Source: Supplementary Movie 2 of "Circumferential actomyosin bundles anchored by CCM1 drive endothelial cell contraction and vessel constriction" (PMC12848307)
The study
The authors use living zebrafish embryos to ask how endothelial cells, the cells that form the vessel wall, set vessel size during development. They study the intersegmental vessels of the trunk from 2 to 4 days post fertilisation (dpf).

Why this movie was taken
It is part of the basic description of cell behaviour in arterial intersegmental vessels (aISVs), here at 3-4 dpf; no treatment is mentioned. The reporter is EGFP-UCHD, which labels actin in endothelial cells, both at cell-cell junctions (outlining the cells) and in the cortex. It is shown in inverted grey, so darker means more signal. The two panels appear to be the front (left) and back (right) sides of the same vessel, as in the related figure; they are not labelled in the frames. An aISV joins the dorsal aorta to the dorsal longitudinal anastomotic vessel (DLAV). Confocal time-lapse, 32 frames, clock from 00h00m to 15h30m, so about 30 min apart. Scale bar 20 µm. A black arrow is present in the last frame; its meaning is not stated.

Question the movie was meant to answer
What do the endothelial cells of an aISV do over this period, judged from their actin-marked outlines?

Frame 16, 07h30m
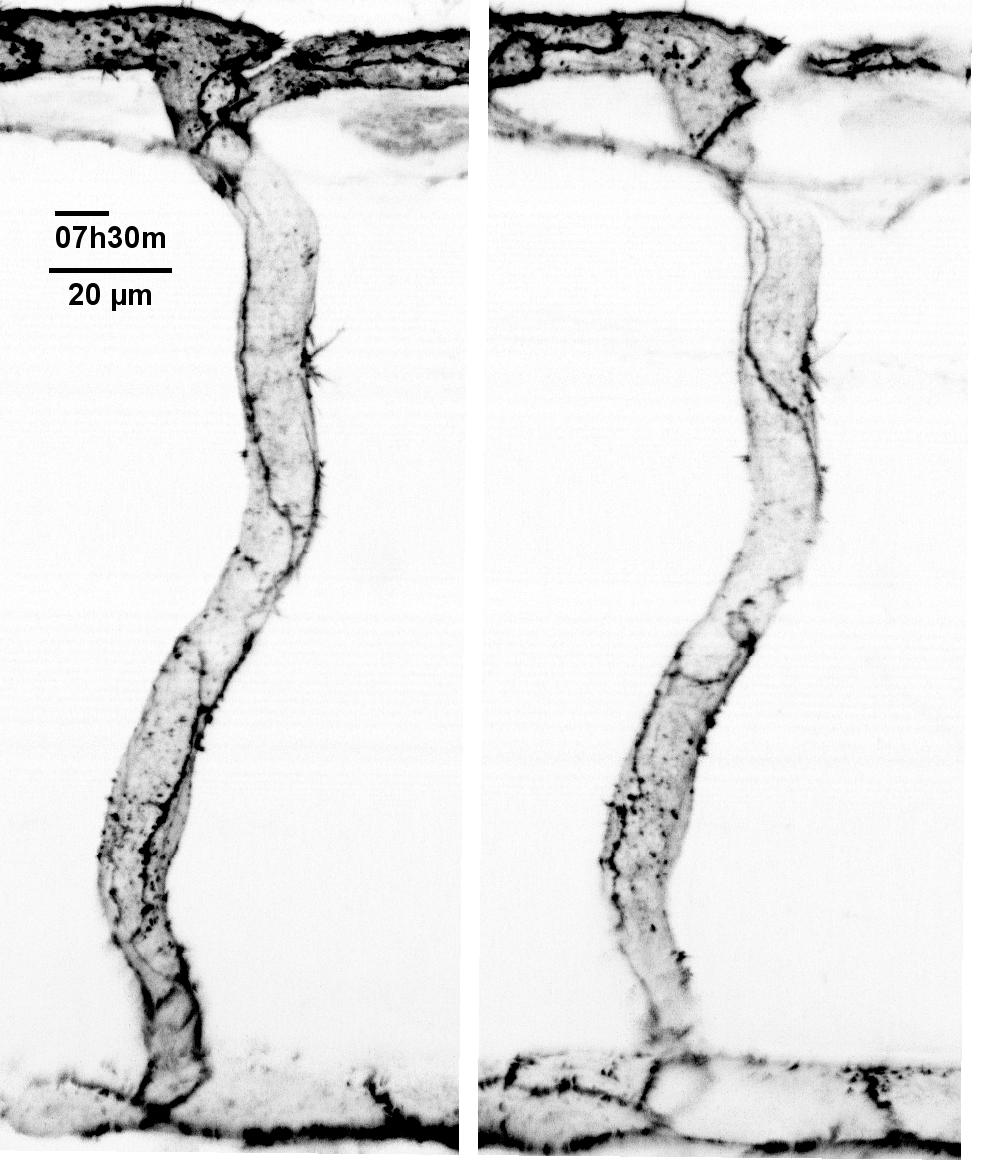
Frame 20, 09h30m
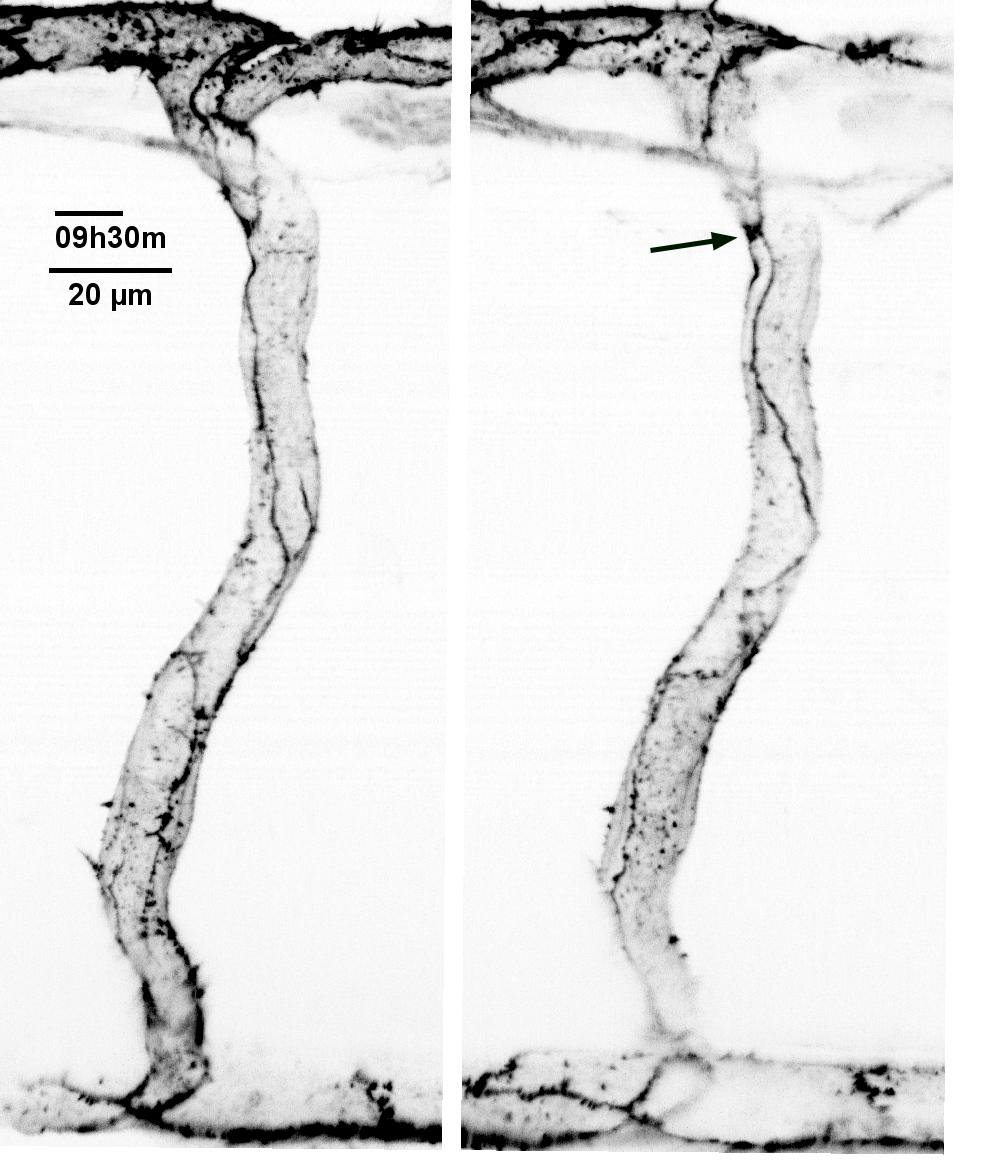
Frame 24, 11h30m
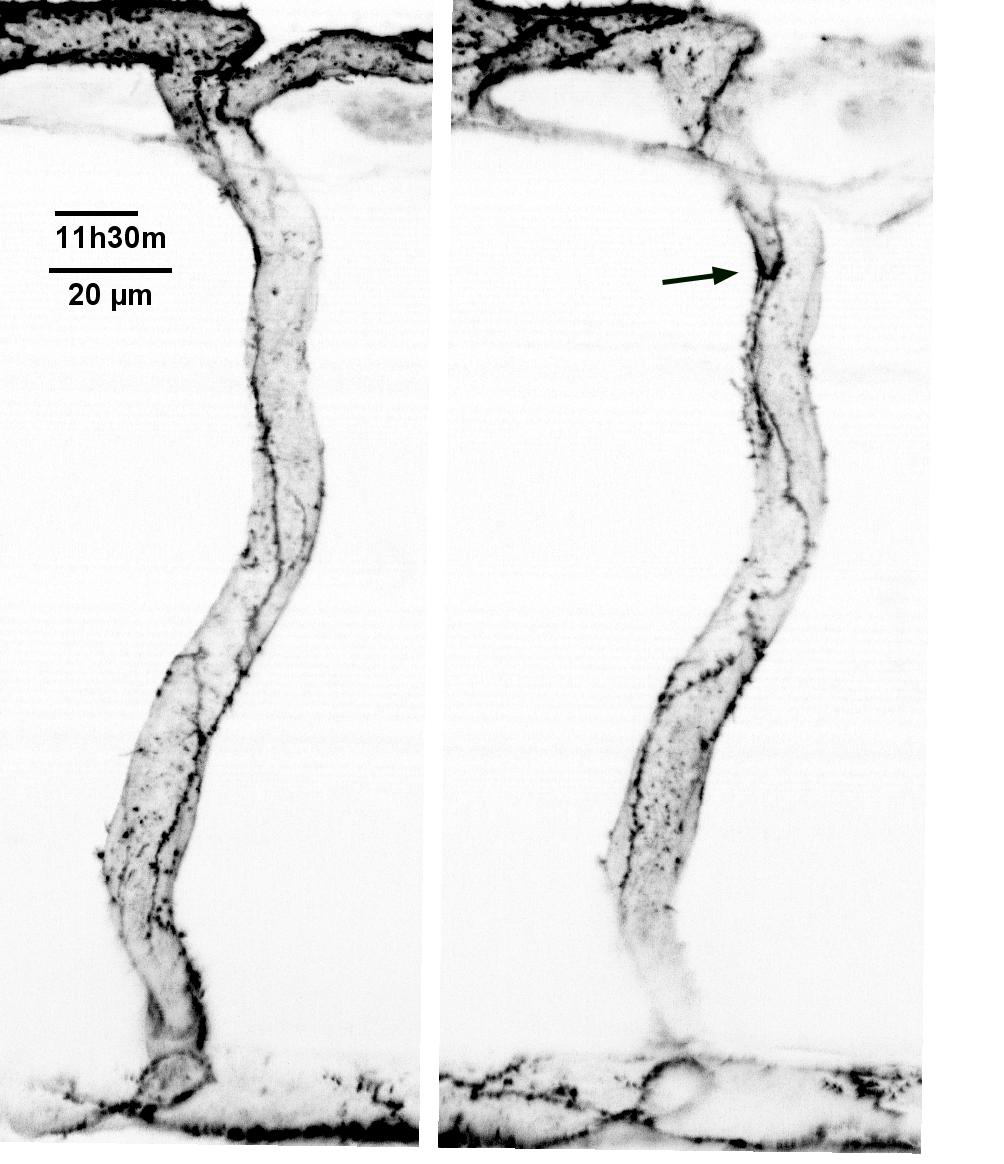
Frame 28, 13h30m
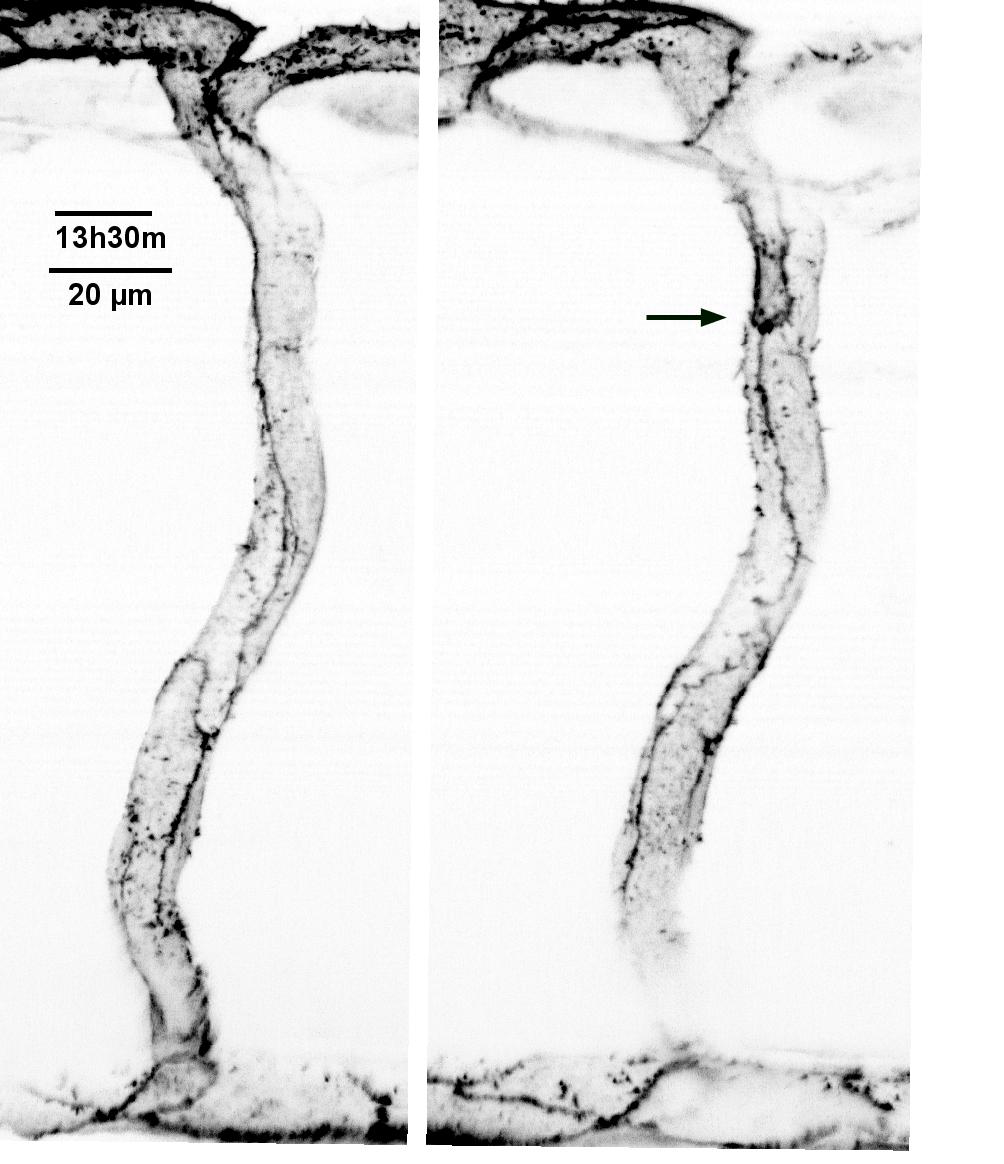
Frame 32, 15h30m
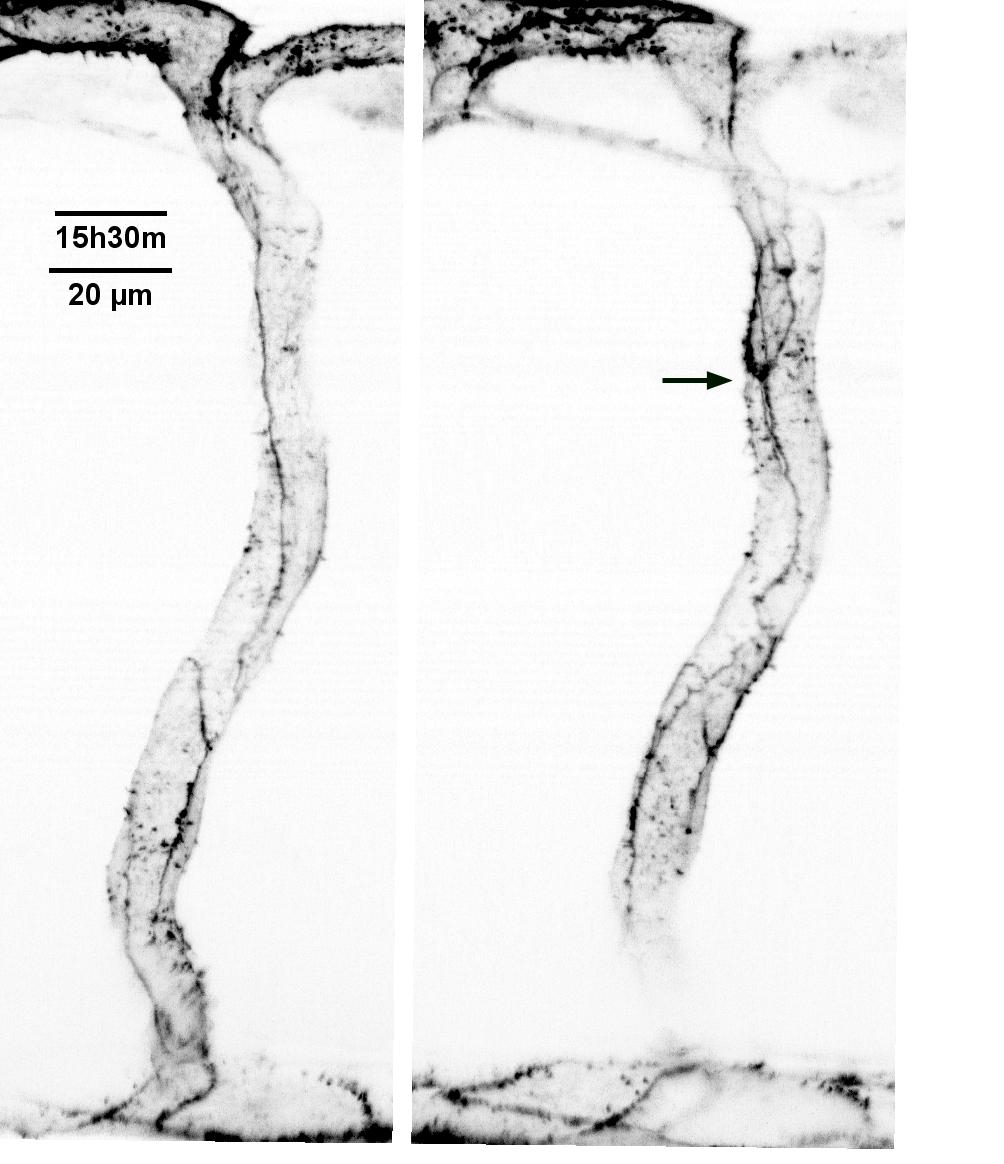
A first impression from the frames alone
A strongly labelled endothelial cell end moves persistently upstream from the DLAV into the artery, changing from a point to a cup to a finger. Seen: a UCHD-rich tip moves ventrally with no clear reversal, about 25 µm between 8h30m and 15h30m, while other borders in the same vessel swing back and forth. It broadens into a cup by 11h30m, becomes a finger about 5 µm wide by 13h30m and tapers by 15h30m. Known: flow in an aISV is expected to run from the aorta to the DLAV, so this is upstream. An earlier study reported arterial ISV cells polarising against flow without migrating (PMC6294260). Inference: a DLAV-side cell invades a perfused artery by wedging between neighbours. Retreat of the cell below is not excluded. The authors' arrow shows they noticed the event; its persistence and shape sequence are what stand out.

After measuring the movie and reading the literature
A vessel cell creeps upstream into an artery
In a living zebrafish embryo, the actin-rich end of a cell from the vessel along the back pulled back about 9 micrometres and then extended more than 25 micrometres down into a small trunk artery, against the expected blood flow; the authors already report cells entering arteries this way.

What this movie cannot test comes first: it has no nuclear or single-cell label and no flow record. Entry of a whole cell, identity of the cell over time, and a role for flow are therefore not shown by the pixels.

What is seen, in one vessel, is clear. A strongly labelled cell end below the DLAV moves ventrally by 25 µm between 8h30m and 15h30m, at 3.7 µm/h, with 0.6 µm scatter about a line and no backward step. Landmarks drift by 1-2 µm at most, and the front and back panels agree. The tip is a knot, then a cup, then a closed finger, then tapers.

The claim of no reversal needs narrowing. Kymographs drawn along the vessel show a caret: the dark dorsal end lies about 15-18 µm along the path in frames 1-3, withdraws to about 8-9 µm around frames 10-14, and only then advances. The automatic edge-finder failed in several of these early frames, so the size of the withdrawal is approximate.

Is it invasion or the neighbour's retreat? After the tip passes, the borders are further apart than just before, at three levels, which favours an advancing, widening cell. But at one level the strip ahead narrowed from 27 to 12-16 px before the tip arrived, so the lower cell's own shrinkage probably helps. I hold an advancing dorsal cell front at 0.8.

The other aISV movie shows the same order of events: withdrawal of about 13 µm, then an advance of about 31 µm in 4.5 h behind a dark knot along a self-seam junction. That is 2 of 2 aISV movies opened, both chosen by the authors as examples. Neither of two venous movies showed a similar long ventral run by eye.

The source paper already contains the finding. Its text says new cells enter from the DLAV and migrate ventrally against flow, displacing neighbours. Supplementary Fig. 3a, from this movie, labels the entry. Fig. 1e and Supplementary Fig. 1d count exchange and immigration in 17-22 vessels per stage. Fig. 3a's drawings even show the dorsal cell shorter, then longer, in Movie 1. The contrast with PMC6294260, which found no arterial migration, concerns an earlier stage, and PMC6737902 reports ventral polarity in aISVs. F-actin-rich junction fronts that move forwards and back are known, on minutes, from PMC6119192.

Left over are a speed, a shape sequence, and a slow withdraw-then-advance order in two selected vessels: a small lead, testable with mosaic membrane and nuclear labels.

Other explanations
(1) The lower neighbour shrinks or retracts and the upper cell follows. For: shared border, strip narrows before the tip arrives. Against: final finger wider than the strip. As sole cause 0.15; as a contribution likely. (2) Rotation, focus or drift: lateral border shifts occur, but landmarks move at most 1-2 µm and both panels show the advance; 0.02. (3) An actin knot gliding along a seam without cell movement: an enclosed area forms behind it; 0.03. (4) Flow as the cause of direction: untested. Withdrawal and advance in the same vessel mean steady flow alone would not explain both, but flow was not measured.

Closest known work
Nearest: PMC12848307 (opened; the source) - same movie, event and interpretation; left over are the speed, shape sequence and the withdraw-then-advance order. PMC6294260 (opened): polarity against flow in arterial and venous ISVs, upstream migration in venous ISVs, no evidence of migration in arterial ISVs (photoconversion at 30 hpf; earlier stage). PMC6737902 (opened): 60% ventral polarity in aISVs after remodelling; cells in future aISVs stay or move slightly ventrally (32-54 hpf). PMC6119192 (opened): same UCHD reporter, F-actin-rich junction-based lamellipodia in the direction of movement, forward and backward junction movement, but on about 6 min cycles rather than hours. Abstract only: PMC8918813 (migration from veins towards arteries), PMC4895482 (flow-induced polarity).

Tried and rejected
Phase correlation on the vessel patch as a drift measure (follows moving borders and arrow). Top-down threshold for frames 1-20 (breaks up in the dark dorsal region), replaced by path kymographs. Automatic steepest-edge tracking is unreliable in several early frames. Movie 1 straight kymograph is contaminated by the overlaid arrow. My first statement that the finger is simply twice the strip width was based on one level; three levels show a mixed picture with pre-arrival narrowing.

